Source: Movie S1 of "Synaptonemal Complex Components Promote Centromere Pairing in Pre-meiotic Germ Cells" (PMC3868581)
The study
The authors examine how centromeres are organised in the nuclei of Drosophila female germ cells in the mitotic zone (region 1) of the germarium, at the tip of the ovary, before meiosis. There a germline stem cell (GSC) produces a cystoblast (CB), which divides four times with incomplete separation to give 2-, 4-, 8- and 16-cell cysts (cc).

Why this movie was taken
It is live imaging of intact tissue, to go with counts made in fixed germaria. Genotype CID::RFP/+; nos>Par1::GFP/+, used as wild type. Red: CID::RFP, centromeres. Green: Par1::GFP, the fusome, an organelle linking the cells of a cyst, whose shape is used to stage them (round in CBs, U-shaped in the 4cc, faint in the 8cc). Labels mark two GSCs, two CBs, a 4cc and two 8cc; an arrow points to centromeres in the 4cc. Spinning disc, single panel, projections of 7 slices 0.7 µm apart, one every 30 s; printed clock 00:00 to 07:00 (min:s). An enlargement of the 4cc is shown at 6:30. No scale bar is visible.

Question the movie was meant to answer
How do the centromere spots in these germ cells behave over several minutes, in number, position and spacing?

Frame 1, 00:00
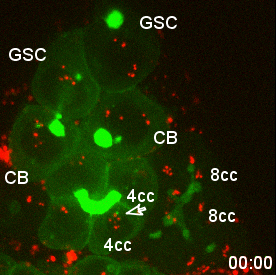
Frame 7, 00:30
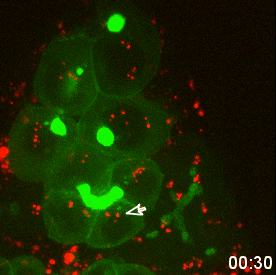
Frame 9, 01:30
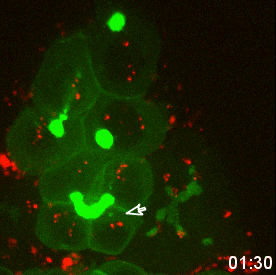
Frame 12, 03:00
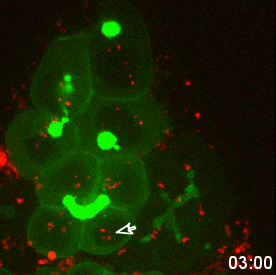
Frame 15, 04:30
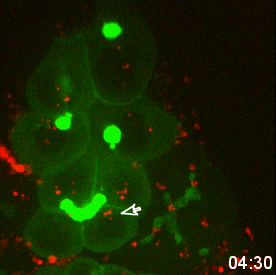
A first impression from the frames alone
One-way centromere drift toward the fusome in a cystoblast still joined to its stem cell. Frames: at 00:00-00:30 about five or six CID spots form a chain clearly to one side of the fusome, on the nucleus's outer flank. The chain tilts by 01:30-02:00 and closes on the fusome through 03:00-04:30. From 05:00 to 07:00 the spots still visible lie under or against the fusome, with one spot always trailing. I see no clear reversal relative to the fusome. This differs from the arrowed 4cc nucleus, whose group goes and returns. Inference: the nucleus may turn slowly in one direction, or the centromeres may be drawn to the fusome side before meiosis and before any multi-cell cyst exists. The Par1 thread suggests this cell has not separated from its stem cell, so the movement could also belong to an early cell-cycle phase, such as relaxation of a post-mitotic centromere cluster.

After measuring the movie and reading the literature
Shifting, turning nucleus carries centromeres beneath the fusome
In one fly germ cell still joined to its stem cell, the centromere spots come closer to the fusome over seven minutes, partly because the whole nucleus shifts (about 1-2 µm) and its spots turn; the brightest spot passes under the fusome rather than stopping at it, but a roll of the whole cell is not ruled out.

The tests that would decide this, three-dimensional tracks with a nuclear envelope marker and microtubule or dynein loss, cannot be run on a single projected movie. What follows concerns one cystoblast.

The approach is real. Relative to the fusome, which removes shared drift, mean spot distance falls from about 19 to 10.5 pixels; for the two spots followed throughout, from 24.5 to 13.8. Scale is inferred at 0.14 µm per pixel.

Much of this is the nucleus. Area fits shift it about 14 pixels toward the fusome axis, whatever the saturation mask. Edges measured below the fusome give less, 8.6 pixels on the left and 6.4, not significant, on the right. The fusome keeps its distance from the outer cell edge. The line between trailing and brightest spot also swings by about 60°.

One of my own arguments failed. The all-spot centroid looked fixed within the nucleus, but spots drop out. The two followed spots move about 7 pixels within the nucleus toward the fusome side. This fits rotation, but leaves some room for attraction. Against attraction, the brightest spot runs from 22 pixels on one side to 7 on the other, and its distance is flat from 05:00.

One-way drift is not established: the nucleus and trailing spot take five and six backward steps (sign-flip p = 0.36 and 0.27; brightest spot 0.04, chosen after viewing).

Only 1 of 2 cystoblasts brings centromeres under its fusome. In the other, spots come slightly nearer and wander, but the nucleus also changes position beside its fusome, and the fusome bud swings the same way. That resembles a rolling cell and strengthens the main rival. In the cell at issue, nucleus and spots turn in opposite senses in the plane, unlike a simple in-plane roll, but a roll about the stem cell-cystoblast axis would escape notice. I put nuclear motion within the cell at 50% and roll or shear at 37%.

All main figures and supplements were opened. The paper calls centromeres highly dynamic and plots counts in living cells, not paths. The nearest opened paper, review PMC9140367, reports the group's 2015 finding of nuclear rotations in premeiotic germ cells. What may remain new is one possible earlier instance, in a cystoblast still joined to its stem cell.

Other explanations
1. Whole-cell roll or tissue shear: about 37%. FOR: 4cc fusome moves about 17 px left, 18 px down; the CB's rough width falls 83 to 74 px; a green granule appears late at its outer side; in the right CB the nucleus swings clockwise round its fusome and its fusome bud swings the same way, -4° to about -90°, as a rolling cell would do. AGAINST for the left CB: stem cell-to-CB fusome angle constant at -118 to -124°, cell-edge-to-fusome constant, and the spot chain turns clockwise while the nucleus passes counter-clockwise round the fusome, unlike a simple in-plane roll. A roll about the stem cell-CB axis remains open.
2. Centromeres drawn to the fusome: about 8%. FOR: falling distance; internal motion of two spots toward the fusome side. AGAINST: brightest spot passes on and its distance is flat from 05:00; much of the shift is nuclear; other spots fade.
3. Relaxation of a post-mitotic cluster: about 3%. The chain lengthens, but rotation would do that in projection, and the Par1 link can last hours.
4. Display or drift artefact: about 2%. Fusome-based coordinates remove shared drift; three saturation masks give the same shift.

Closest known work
Nearest opened: PMC9140367 (review; passages). Citing Christophorou et al. 2015, it says Klaroid/Klarsicht tether centromeres to the envelope and interact with microtubules, inducing nuclear rotations and centromere clustering, beginning before the last premeiotic mitosis. Same: nuclear rotation carrying centromeres. Left as new: one possible instance in a CB still joined to its stem cell. The 2015 paper was not found in my searches, so it may already include CB data.
PMC3868581 (source; opened): same movie, movements called dynamic at all stages; no nuclear or fusome-relative analysis found.
PMC8489027 (passages): live GFP::Par-1 stages of the GSC-CB link, tens of minutes to hours; explains the thread, no centromere tracks in the passages read.
PMC3868550, PMC3868570: search listing only, on germline pairing.

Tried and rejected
My first claim that spots do not move within the nucleus: withdrawn after the two-spot test.
Fusome attraction as main cause: unlikely, not excluded.
Strict one-way motion: backward steps and weak sign-flip tests.
In-plane tissue rotation: 4cc axis turns only about 10° apart from one overlay-affected frame.
Automatic arrowed-4cc track: failed; lower-left 4cc track not validated.
Right-hand membrane: jumps, so width is rough.
Literature searches for directed centromere-to-fusome movement in CBs: nothing direct.
Not possible here: 3D tracks, envelope marker, colcemid or dynein loss.

